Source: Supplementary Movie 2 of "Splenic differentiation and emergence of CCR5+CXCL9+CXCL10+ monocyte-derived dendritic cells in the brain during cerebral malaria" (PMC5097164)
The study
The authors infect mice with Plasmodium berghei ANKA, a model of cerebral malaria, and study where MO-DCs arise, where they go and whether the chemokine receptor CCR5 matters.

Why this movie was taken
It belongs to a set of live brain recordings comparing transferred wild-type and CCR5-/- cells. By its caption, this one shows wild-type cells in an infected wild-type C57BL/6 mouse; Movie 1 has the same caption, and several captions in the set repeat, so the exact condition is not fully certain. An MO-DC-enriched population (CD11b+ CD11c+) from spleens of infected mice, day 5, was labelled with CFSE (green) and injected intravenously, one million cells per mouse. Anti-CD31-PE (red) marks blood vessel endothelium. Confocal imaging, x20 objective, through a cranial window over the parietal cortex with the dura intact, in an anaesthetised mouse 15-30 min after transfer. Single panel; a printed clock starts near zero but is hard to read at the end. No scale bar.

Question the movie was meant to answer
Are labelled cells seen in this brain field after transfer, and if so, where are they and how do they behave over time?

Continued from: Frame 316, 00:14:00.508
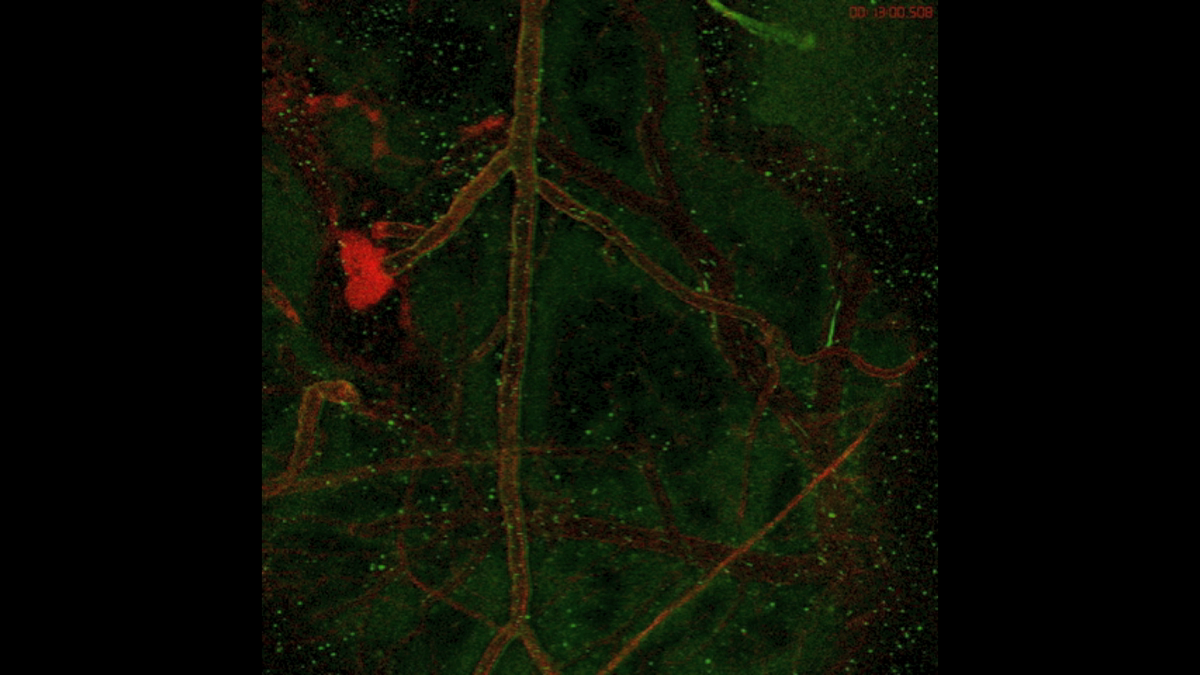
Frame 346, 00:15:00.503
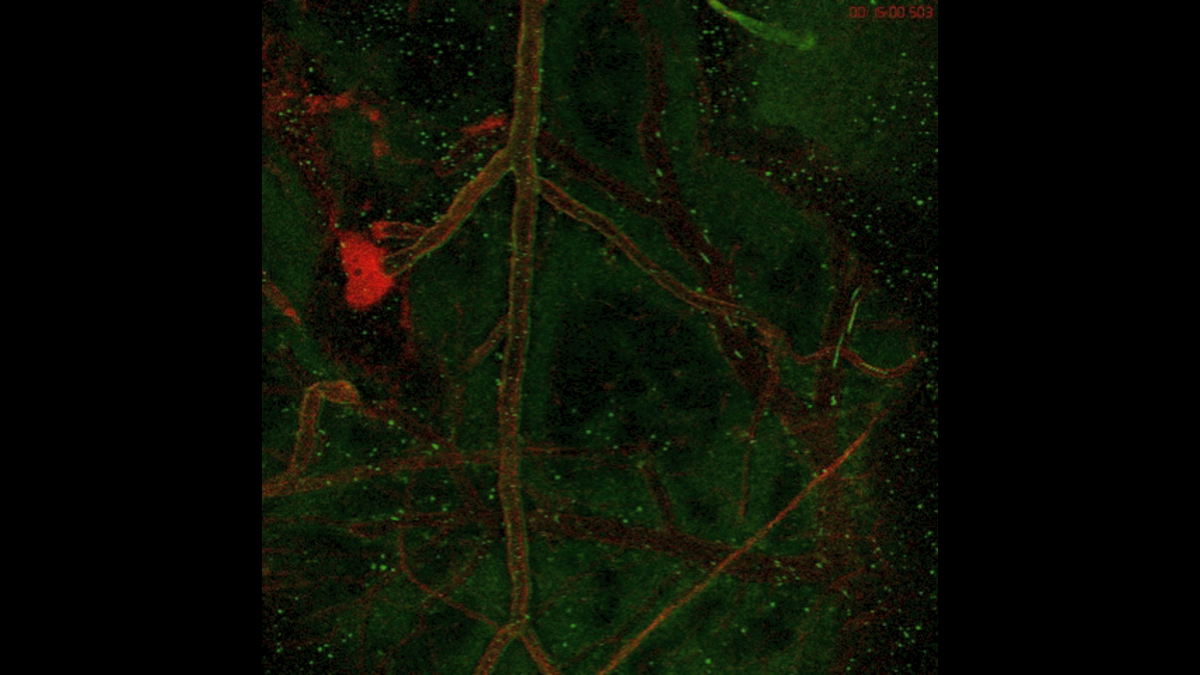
Two printed minutes on (13:00 to 15:00), blood has replaced the labelled cells in the venules twice, without visible accumulation. The right-hand venule lost its long CFSE streak by 14:00, then gained a pair of long parallel streaks with a short, compact cell nearer the trunk. A compact spot lay close to that place at 14:00, so slow rolling is possible, but a new arrival is equally plausible.

The central venule held a short, thick cell beyond the arteriolar crossing at 14:00. A similar one at 15:00 lies slightly farther from the trunk. If flow runs toward the trunk, this is more likely a different cell than one crawling against the current.

The arteriolar branch carried long, fine parallel streaks at 14:00, mostly gone by 15:00. This supports the idea that labelled material also passes through the arterial side, probably faster. An irregular trunk object at 14:00 also cleared. The lower-left cluster stays fixed, with no visible wall crossing.

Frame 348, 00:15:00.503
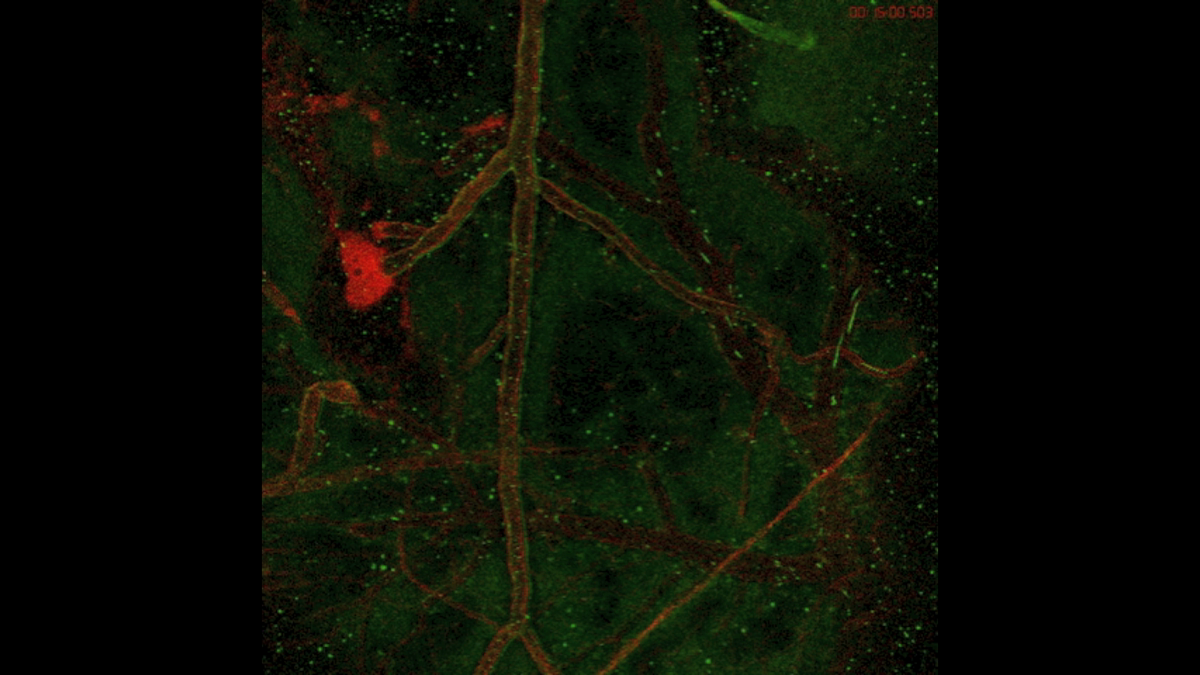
No new biology can be read here: the printed clock is still at 15:00 and both frames show the same scan. The labelled cells in the central and right-hand venules keep exactly the same places because no time has passed, so this is not evidence of arrest.

The movie up to this point shows CFSE-labelled cells reaching the surface vessels of the cortex in irregular groups and being replaced from one minute to the next. No bright cell stayed put in the wide venules, and none was seen crossing the CD31-marked wall. Brief rolling or short pauses could still have occurred between scans, and a spot beside thin lower-left vessels did linger from 6:00 to 7:00.

Slow movement did occur elsewhere. A compact spot crept steadily along the CD31-outlined crosswise vessel at left, covering about twice the main arteriole's width between 2:00 and 15:00, far slower than any rolling cell. It could be a crawling transferred cell in or on that vessel, or an autofluorescent resident cell. The hundreds of small specks that held their places, including the lower-left cluster, remain unidentified. Arrest in deeper capillaries, or later than this window, is not tested, and this movie alone cannot show what CCR5 contributes.

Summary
In this infected wild-type mouse (opening title "WT inf > WT inf"), CFSE-labelled cells from the transferred MO-DC-enriched population travel in the blood through surface vessels of the cortex. Venules, identified here by their width and merging pattern, join into a draining trunk. CD31 outlines a probable arteriole more sharply, and fine dashes show that labelled material passes through it too.

The movie holds 16 scans, one per minute. At 0:00 a bright, elongated cell lay in the upper venule; by 1:00 it had gone. Labelled cells came in irregular groups, notably at 0:00, 5:00, 8:00 and 11:00–12:00, with quieter views at 2:00–4:00, 6:00–7:00 and 10:00. Most signals were streaks along the vessel axis, as expected for cells moving while being scanned. Shorter, thicker ones in the central venule, as at 4:00 and 12:00, may have been slower cells near the wall. Uneven delivery in blood probably explains the groups. The vessel pattern stayed stable, and no bright cell visibly accumulated or crossed the wall. Outside the wide venules, hundreds of small specks stayed fixed and a few crept slowly.

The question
Largely answered for this field. Labelled cells are seen, almost all of the bright ones inside vessels, chiefly the probable venules (0:00, 5:00, 8:00, 12:00 and 15:00), and they pass through. In the venules on the right, bright signals fall on the same place in successive minutes no more often than in scans six or more minutes apart (about 7% in both), as expected for new cells sharing the same paths. Lasting arrest of bright cells in these venules, and emigration, are not seen. Rolling remains possible, because a roller at the speeds reported in this model, about 5–23 µm per second [PMC4102563], would be far away a minute later. In thinner vessels a spot lingered at 6:00–7:00 and another crept for minutes. The absence of emigration agrees with work in which monocytes adhered but largely did not leave brain vessels in this model [PMC4102563]. Companion fields, one with wild-type and one with CCR5-/- cells, do contain large bright bodies, of unproven identity, that stay fixed throughout; none is present here. One field cannot show whether infection or CCR5 alters this behaviour.

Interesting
1. A compact spot moves along the CD31-outlined crosswise vessel at left from 2:00 to 15:00, about twice the arteriole's width in 13 minutes, while neighbours stay still. Another, beyond the lower-left cluster, moves about four of its own widths from 4:00 to 8:00 and then pauses. I am confident of the movement and unsure of the identity: crawling transferred cells, or mobile autofluorescent resident cells. Imaging before transfer, then staining fixed tissue for CD45 and a donor marker, would separate these and identify the fixed specks.

2. At 12:00–13:00, streaks follow one side of the central venule. Side-by-side laminar streams from merging venules could cause this, or near-wall rolling. I am moderately sure of the pattern and unsure of the cause. Fast line scans with co-injected inert beads would compare cell speed with flow, and blocking adhesion molecules would test rolling.

3. A side branch of the lower venule held bright signal, in it or at its mouth, at 0:00, 2:00, 3:00, 8:00 and 11:00 and looked empty in most other views. It probably drains a small capillary territory that delivers cells intermittently. Chance sampling of rare cells could explain the gaps. Faster volumetric imaging with a plasma dye would show whether capillary flow there stalls and restarts.

